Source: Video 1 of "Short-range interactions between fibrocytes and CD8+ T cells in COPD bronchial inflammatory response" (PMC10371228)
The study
The authors examine whether and how fibrocytes (fibroblast-like leukocytes) and CD8+ T cells affect one another in COPD, using patient lung tissue, cell culture and a computational model.

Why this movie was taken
It is part of the live imaging of an autologous co-culture, with both cell types purified from the blood of COPD patients. The CD8+ T cells were non-activated (no anti-CD3/CD28 beads) and had been added to the fibrocytes two days earlier. Single panel, phase contrast, 20x objective, no fluorescent marker. CD8+ T cells are the small bright round cells; fibrocytes are the adherent elongated cells. One lymphocyte was tracked by hand: a blue dot marks its position and a blue line its path; both are overlays, not stains. One image every 2 min; the printed clock runs from 0 to 180 min. Scale bar 50 µm.

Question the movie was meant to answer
How does an individual CD8+ T cell move over time in a culture containing fibrocytes, and what is its position relative to them?

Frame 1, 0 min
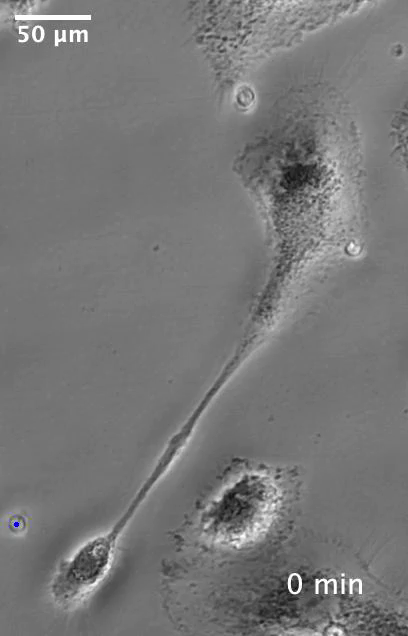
This culture pairs two blood-derived cell types from COPD patients. Fibrocytes are leukocytes of monocyte lineage that attach, spread and take on fibroblast-like features. CD8+ T cells are cytotoxic lymphocytes that, in general, crawl by actin-driven amoeboid movement, steered by chemokines and slowed by adhesion or antigen recognition. Here the T cells had no bead stimulation, so any interaction should depend mainly on what the fibrocytes display or secrete. The tracked path will show whether one T cell wanders, approaches a fibrocyte or stays on it.

After two days together, the fibrocytes are firmly adherent and polarised. The central one has a broad, thin, granular lamella drawn into a process running toward a compact body near the tracked cell. The whole structure spans nearly 400 µm, and it may be one stretched fibrocyte or two joined cells; phase contrast cannot settle this. The tracked T cell is round, about 10 µm across, with no evident leading edge or uropod, and lies on open substrate some 30–40 µm from that compact body, so it starts out of visible contact. Other small round cells, presumably T cells, already sit at fibrocyte margins, one on the central cell's flank. Whether they are held there or just passing, a single frame cannot tell.

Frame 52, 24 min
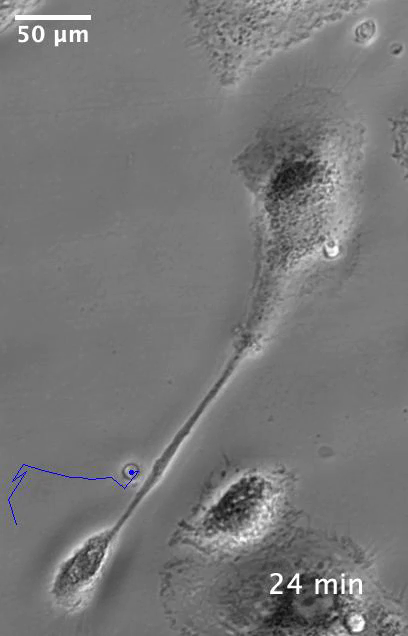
The tracked CD8+ T cell has crossed open substrate and reached the fibrocyte process. It first moves away from the compact body and doubles back once. From about 8 min it takes a fairly straight run, then its path turns sharply beside the process at 20–22 min, perhaps touching it. At 24 min it sits within a few micrometres of the process, contact unproven. Its path averages roughly 6 µm/min, close to T cells crawling in collagen gels, but migrating T cells normally polarise (PMC2276041) and this one looks round whenever seen. Passive drift is therefore a real alternative: a free round cell, presumably another T cell, skirts the upper fibrocyte's margin and ends up displaced by almost the same amount and direction, about 90 µm against 84 µm, although the individual steps do not match. Slow bulk flow, a fibrocyte-derived chemoattractant or a persistent random walk could each explain the approach.

The flank T cell behaves differently: it stays with the central fibrocyte and ends about 12 µm farther in, inside its outline, probably adhering. That fibrocyte's lamella narrows into a ruffled patch at the base of the process, consistent with local retraction.

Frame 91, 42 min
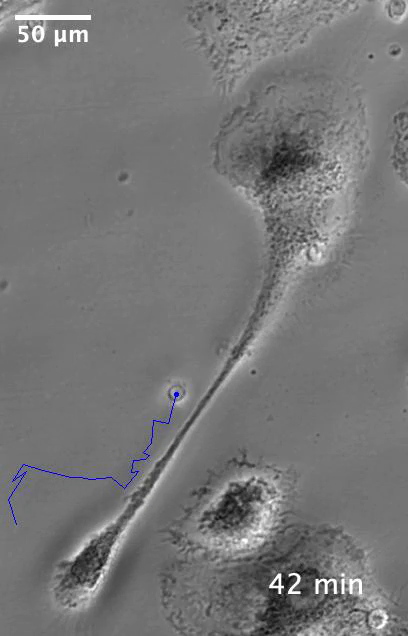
The tracked CD8+ T cell stays near the fibrocyte process without being captured: it works along the same side toward the lamella, advancing about 60 µm in 18 min. It dithers at first, gaining only about 15 µm by 32 min, then moves faster. It comes close to the process around 30 and 38 min, then moves off each time, ending roughly 10 µm clear. Brief, weak contacts would explain this, as would a shallow chemoattractant gradient around the fibrocyte or a wandering or drifting cell that happens to follow it; contact itself is still unproven. It shows no sign of a lasting synapse-like arrest.

The flank T cell behaves differently, remaining on the central fibrocyte while moving about 12 µm inward, more than its own width, so it is probably adherent but not fixed in place. That fibrocyte is remodelling: its lamella extends a ruffled edge by over 10 µm, probably through actin polymerisation, and the neck above the process slims. The ruffled patch at the base persists, with small blebs on both sides, and slides about 10 µm toward the compact body, probably following the narrowing neck. From 32 min, a swelling moves along the process toward the compact body, suggesting cytoplasmic flow or transport.

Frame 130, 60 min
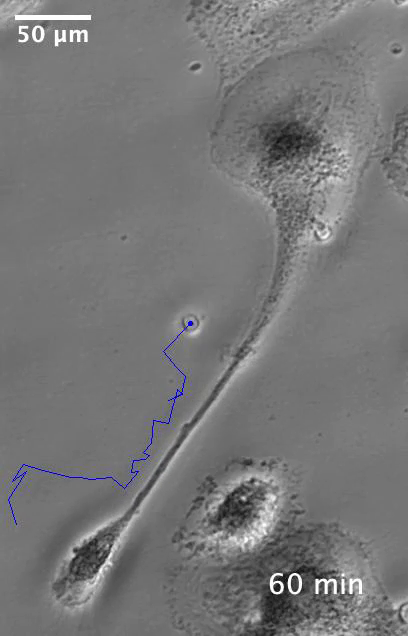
The tracked CD8+ T cell leaves the fibrocyte process's immediate surroundings, so proximity has not led to lasting capture. It dithers without net progress until 50 min, then advances along the process while veering away, and covers about 25 µm in its last 2 min. It ends roughly 30 µm clear, although that last step heads back toward the fibrocyte. This stop-and-go movement fits intermittent amoeboid motility, but a cell that stays round through so long a step could also have been shifted by the medium. The widening gap weakens the idea of strong, continuous guidance by the process, but a diffuse attractant or a random walk both remain possible.

The central fibrocyte seems to be shifting its mass away from the compact body, which stays put. Its lamella advances some 15–20 µm to meet or overlap the upper fibrocyte, its dense central region follows by about 15 µm, and the neck narrows. Actin-driven spreading with contraction behind it would explain this. The flank T cell moves a similar distance in the same direction, so it is probably carried while adherent rather than migrating independently.

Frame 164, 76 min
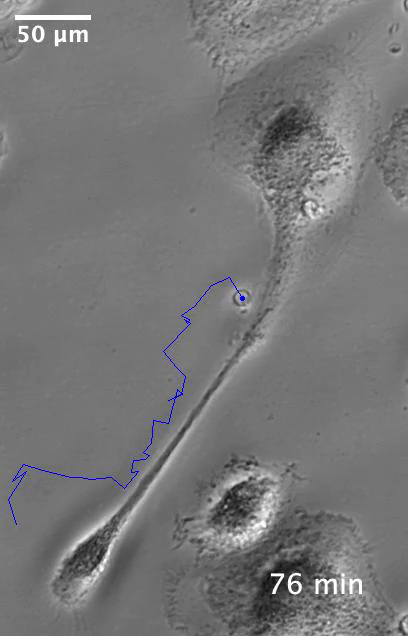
The tracked CD8+ T cell turns back toward the central fibrocyte after a pause in open substrate. It stays within about 6 µm of one spot until 68 min, then speeds up to 5–9 µm/min, first moving obliquely toward the lamella and, after a sharp turn at 74 min, straight at the process neck. At 76 min its edge lies perhaps 5–10 µm away, still without proven contact. The turn occurs some 20 µm from the fibrocyte, so visible contact is unlikely to have triggered it. A soluble attractant could explain this return, but so could the random reorientation of a stop-and-go walk.

The flank T cell moves about 15 µm farther inward, roughly twice the shift of the fibrocyte's dense central region. That weakens my suggestion that it is simply carried; it probably also crawls over the fibrocyte or rides faster-moving cortex. The central fibrocyte's mass keeps creeping away from the compact body, which remains anchored and becomes smoother as its junction with the process thickens, suggesting local cytoplasmic redistribution.

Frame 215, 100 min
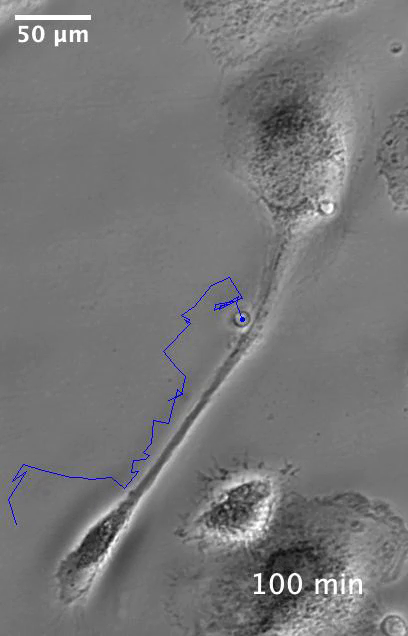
The tracked CD8+ T cell now lingers locally instead of crossing open substrate. It backs off about 15 µm from the central fibrocyte's neck by 84 min, returns by 86 and shuttles over the same short stretch. By 96 min it has moved about 14 µm alongside the process, where it remains almost still to 100 min, its edge seeming to abut the fibrocyte. This is the strongest sign of contact so far, and early adhesion is plausible, but a few minutes cannot separate it from another pause.

The flank T cell reverses course, moving roughly 10 µm outward to the fibrocyte's margin, which favours crawling over passive carriage.

In the central fibrocyte, one side of the lamella withdraws while the neck narrows beneath a newly ruffled border. The compact body slims, its dense contents shift about 10 µm into the thickening process, and its far tip barely moves. Actomyosin contraction against a still-adherent rear could explain this. Nearby, another fibrocyte spreads a ruffled lamella by some 25 µm.

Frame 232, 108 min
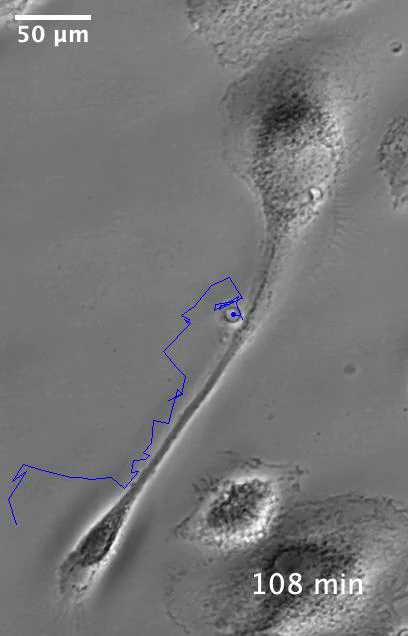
The tracked CD8+ T cell stays beside the fibrocyte process for a further 8 min, drifting only about 6–7 µm, mostly by 104 min. The process straightens and shifts 3–4 µm in the same direction, and a small bleb on its near side moves about 5 µm with it, so the T cell may have been partly pushed or carried along rather than crawling. This strengthens the case for contact, though coincident movement cannot prove adhesion.

The central fibrocyte is apparently tightening its body. Its flank beside the other T cell withdraws, leaving a fringe of fine parallel strands, probably retraction fibres still anchored to the substrate, while a thin lamella on its opposite side becomes better defined. Contraction between these adhesions and the anchored compact body could pull the process straight. The flank T cell moves about 12 µm inward, mainly by 104 min, then stops; crawling remains likely, but the moving margin may have helped carry it.

The nearby small fibrocyte fills in its spiky border with ruffled lamella, indicating active spreading.

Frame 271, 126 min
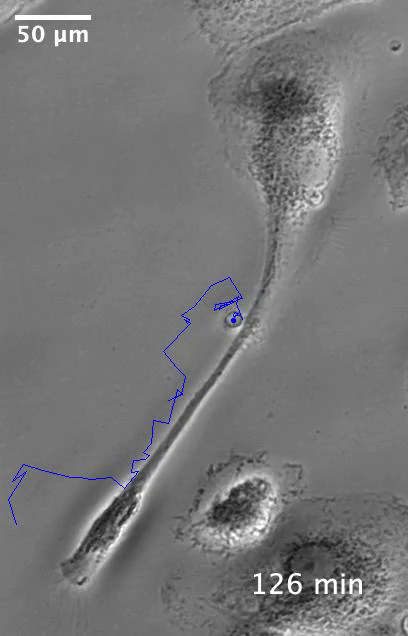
The tracked CD8+ T cell has gone from wandering to a local stay: over 18 min it shifts only a few micrometres toward the fibrocyte process and back, its edge still close to or against it. The process makes a smaller swing to and fro over much the same time, so the two may be mechanically coupled. With the earlier pause, the cell has now lingered here for about 30 min, longer than its previous stops. Weak adhesion has become more likely, but the cell stays round and does not flatten, so nothing here shows a synapse or signalling. The process's long-standing ruffled patch now bulges mainly opposite the T cell; because the patch was there before the T cell settled, spontaneous ruffling is the simpler reading. The flank T cell also stays at its margin.

The central fibrocyte extends its lamella sideways by about 10 µm, while its neck loses its thin veil and tightens into a cable. The compact body becomes more rod-like: its dense contents advance about 15 µm toward the process and its far tip withdraws about 10 µm, so this anchor may be starting to yield to contraction. The small fibrocyte's ruffled rim becomes more even, suggesting spreading in several directions.

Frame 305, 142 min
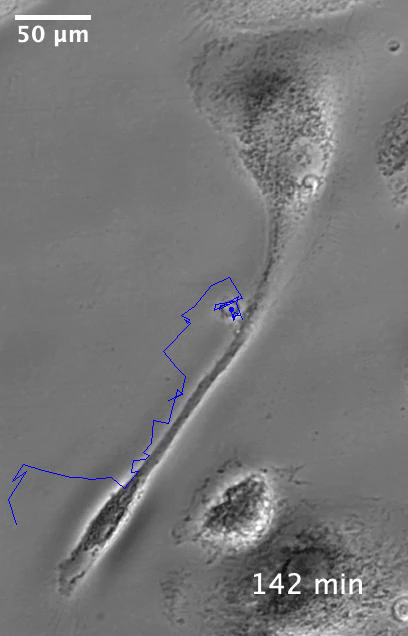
The tracked CD8+ T cell remains confined beside the fibrocyte process, where it has now lingered for about 46 min. It shifts about 7 µm along the process toward the lamella, mostly between 130 and 136 min, then nearly stops. At 142 min a gap of a few micrometres seems to open, bridged at most by fine material at the process edge. The stay fits weak, reversible tethering better than firm adhesion, though local attractant or low motility could also explain it. The process's ruffled bulge opposite the T cell subsides although the T cell is still there, which favours spontaneous fluctuation of the older patch.

The flank T cell moves roughly 8–9 µm inward, still on the central fibrocyte. Beside it, a smooth pale oval about 20 by 28 µm now stands out, with a clear rim and a few dark granules; it is probably the fibrocyte's nucleus, although a vacuole is possible. That fibrocyte pushes its lamella sideways by about 14 µm while its dense central region shifts the same way and the margin below straightens, suggesting polarised protrusion balanced by tension. The compact body slims, but its far tip re-extends about 7 µm, which weakens my idea that this anchor is yielding. The small fibrocyte's rim fluctuates and turns spikier without clear net spreading.

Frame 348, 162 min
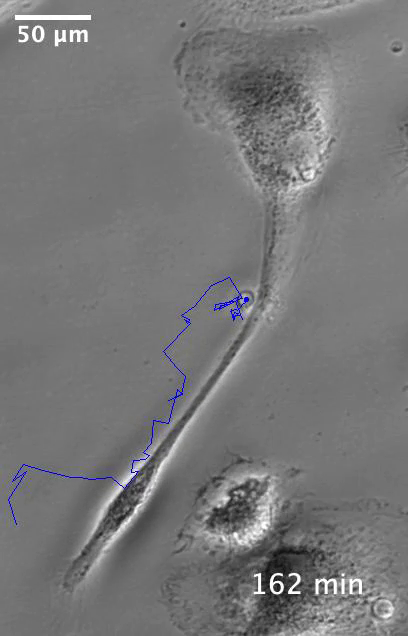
The tracked CD8+ T cell remains in the fibrocyte's neighbourhood, now for about 66 min. It hardly moves until 152 min, then shifts about 9–10 µm obliquely toward the lamella by 158 min and nearly stops, its edge again seeming to abut the process. Over the same 6 min, a bead in the ruffled patch on the far side of the process moves about 9 µm in almost the same direction. The T cell may therefore have been carried by the process surface, which would imply a tether, or both may have moved independently; firm arrest is still not shown, since the cell does not flatten.

The process keeps its bend of about 20–25° at this ruffled patch, a bend already present before the T cell settled here; its corner now merely looks sharper as the segments on either side straighten. Tension across an adhesion near the patch could hold it, and the T cell is unlikely to have created it.

The central fibrocyte extends its ruffled lamella another 8–10 µm sideways while its opposite margin withdraws. Dense contents in the compact body move roughly 10 µm into the process, leaving a thinner, still anchored tip, consistent with contraction or cytoplasmic flow. The flank T cell mostly jitters at its margin, ending several micrometres farther inward.

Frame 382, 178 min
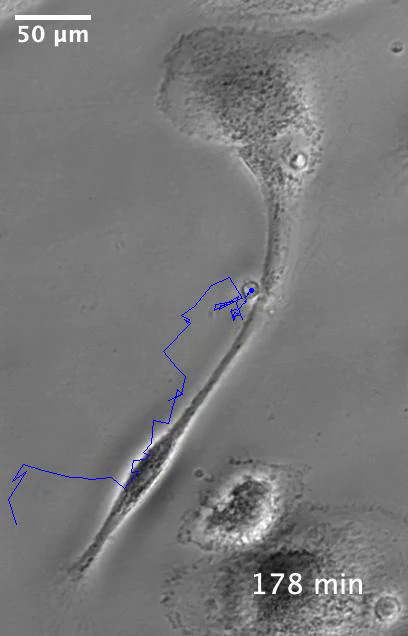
The tracked CD8+ T cell stays with the fibrocyte process, having now lingered there for about 82 min. It creeps only about 7 µm along the process toward the lamella, far slower than its early runs, with its edge close to or against it. Such slow sliding fits weak, renewable adhesion, though local attractant or low motility remain possible. It is still round, and nothing shows an arrested synapse.

The central fibrocyte advances its lamella sideways by about 11 µm, mostly between 166 and 172 min, when a thick ruffled rim forms, probably by actin polymerisation; the rim then thins as the advance stalls. The opposite margin withdraws several micrometres. The swelling in the compact body travels about 20 µm up the process, while the thin tip retreats roughly 10 µm, leaving only faint traces. This revives the idea that the rear anchor is yielding to contraction, although a separate cell moving along the process would look similar. The flank T cell moves about 10 µm inward, mainly after 170 min, more consistent with crawling than firm tethering.

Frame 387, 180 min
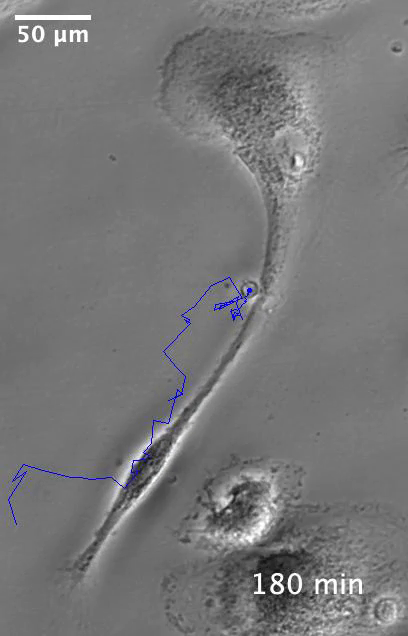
The tracked CD8+ T cell ends the recording still lingering at the bend in the fibrocyte process, shifting only 1–2 µm in these last 2 min, which is within tracking error. It remains round, its edge close to or against the process. Of its net displacement of nearly 220 µm, almost all came in the first 76 min; since then it has stayed within a few tens of micrometres. That switch from fast runs to local shuttling and slow creep fits weak, renewable adhesion near the fibrocyte. One cell, without a fibrocyte-free comparison, cannot exclude a spontaneous loss of motility, and contact remains unproven.

The flank T cell and the central fibrocyte hardly change, so the fibrocyte's lamella and thickened process hold their shape after the earlier burst of remodelling. The small fibrocyte is more active: its rim becomes more ragged and a cleft deepens beside its dense centre, probably reflecting cortical ruffling and contraction rather than net spreading.

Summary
Fibrocytes here form an adherent, slowly remodelling landscape among which small, round CD8+ T cells move intermittently, by crawling, passive drift or both. The tracked T cell starts on open substrate, approaches the central fibrocyte's process by 20–24 min, follows it without capture, and is about 30 µm clear at 60 min. It turns back by 76 min and shuttles near the neck. From about 96 min it lingers beside the process until 180 min, with small drifts and one brief gap near 142 min. Its displacement, nearly 220 µm, is almost all gained in the first 76 min, and its mean step speed falls from about 5 to about 1 µm/min. Weak, renewable adhesion or local attraction could explain the slowdown; so could spontaneous loss of motility or a loose cell settling.

Meanwhile the central fibrocyte advances its lamella, withdraws other margins and tightens its neck, consistent with actin-driven protrusion and contraction. The compact body's tip stays anchored for about 100 min. Its dense contents begin to advance by about 84 min and move up the process fastest after 160 min. Another T cell remains on this fibrocyte throughout.

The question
The movie answers partly. It clearly shows this CD8+ T cell's displacement: stop-and-go steps reaching several micrometres per minute (0 and 60 min frames, and the 76 min note), then confined shuttling and creep (108, 142 and 180 min). It does not show how the cell is propelled. The cell stays round, whereas migrating T cells normally polarise (PMC2276041), and during the first 24 min a free neighbour is displaced about as far in nearly the same direction. Its position relative to the fibrocyte changes from open substrate, through repeated close approaches, to about 84 min beside the process, within a few micrometres or apparently touching. Several small shifts then coincide with movements of the process, so mechanical contact is likely but unproven, because phase halos blur the boundary. There is no visible synapse-like flattening. One track, without a fibrocyte-free comparison, cannot show whether the fibrocyte attracted or slowed it.

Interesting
1. The dense swelling of the compact body travels roughly 75 µm up the process, about half of it after 142 min. It could be a nucleus with cytoplasm advancing during rear retraction, or a second cell moving along the first. A pale, rimmed oval in the broad lamella looks like a nucleus, which favours two cells or a binucleate one. The movement is certain, its identity is not. Nuclear staining with mosaic membrane dyes would decide.

2. The flank T cell moves inward from the margin by about 65–70 µm overall, similar to the fibrocyte's dense region. Despite earlier signs of independent crawling, net carriage by the fibrocyte now seems likely, with local crawling added. It may lie on, under or inside the fibrocyte, next to the pale oval. Confocal imaging of both membranes, with integrin blockade, would test attachment and uptake.

3. The T cell settles beside a ruffled patch where the process already bends by 20–25°, a patch formed in the first 24 min. Patch and bend therefore precede the T cell's stay and are unlikely to be its effect; the patch may instead be a sticky or tethering site, with low confidence. At 152–158 min the patch and the T cell move together by about 9 µm. Labelled adhesions and integrins, comparing patches with smooth stretches of process, would test whether T cells stop preferentially there.

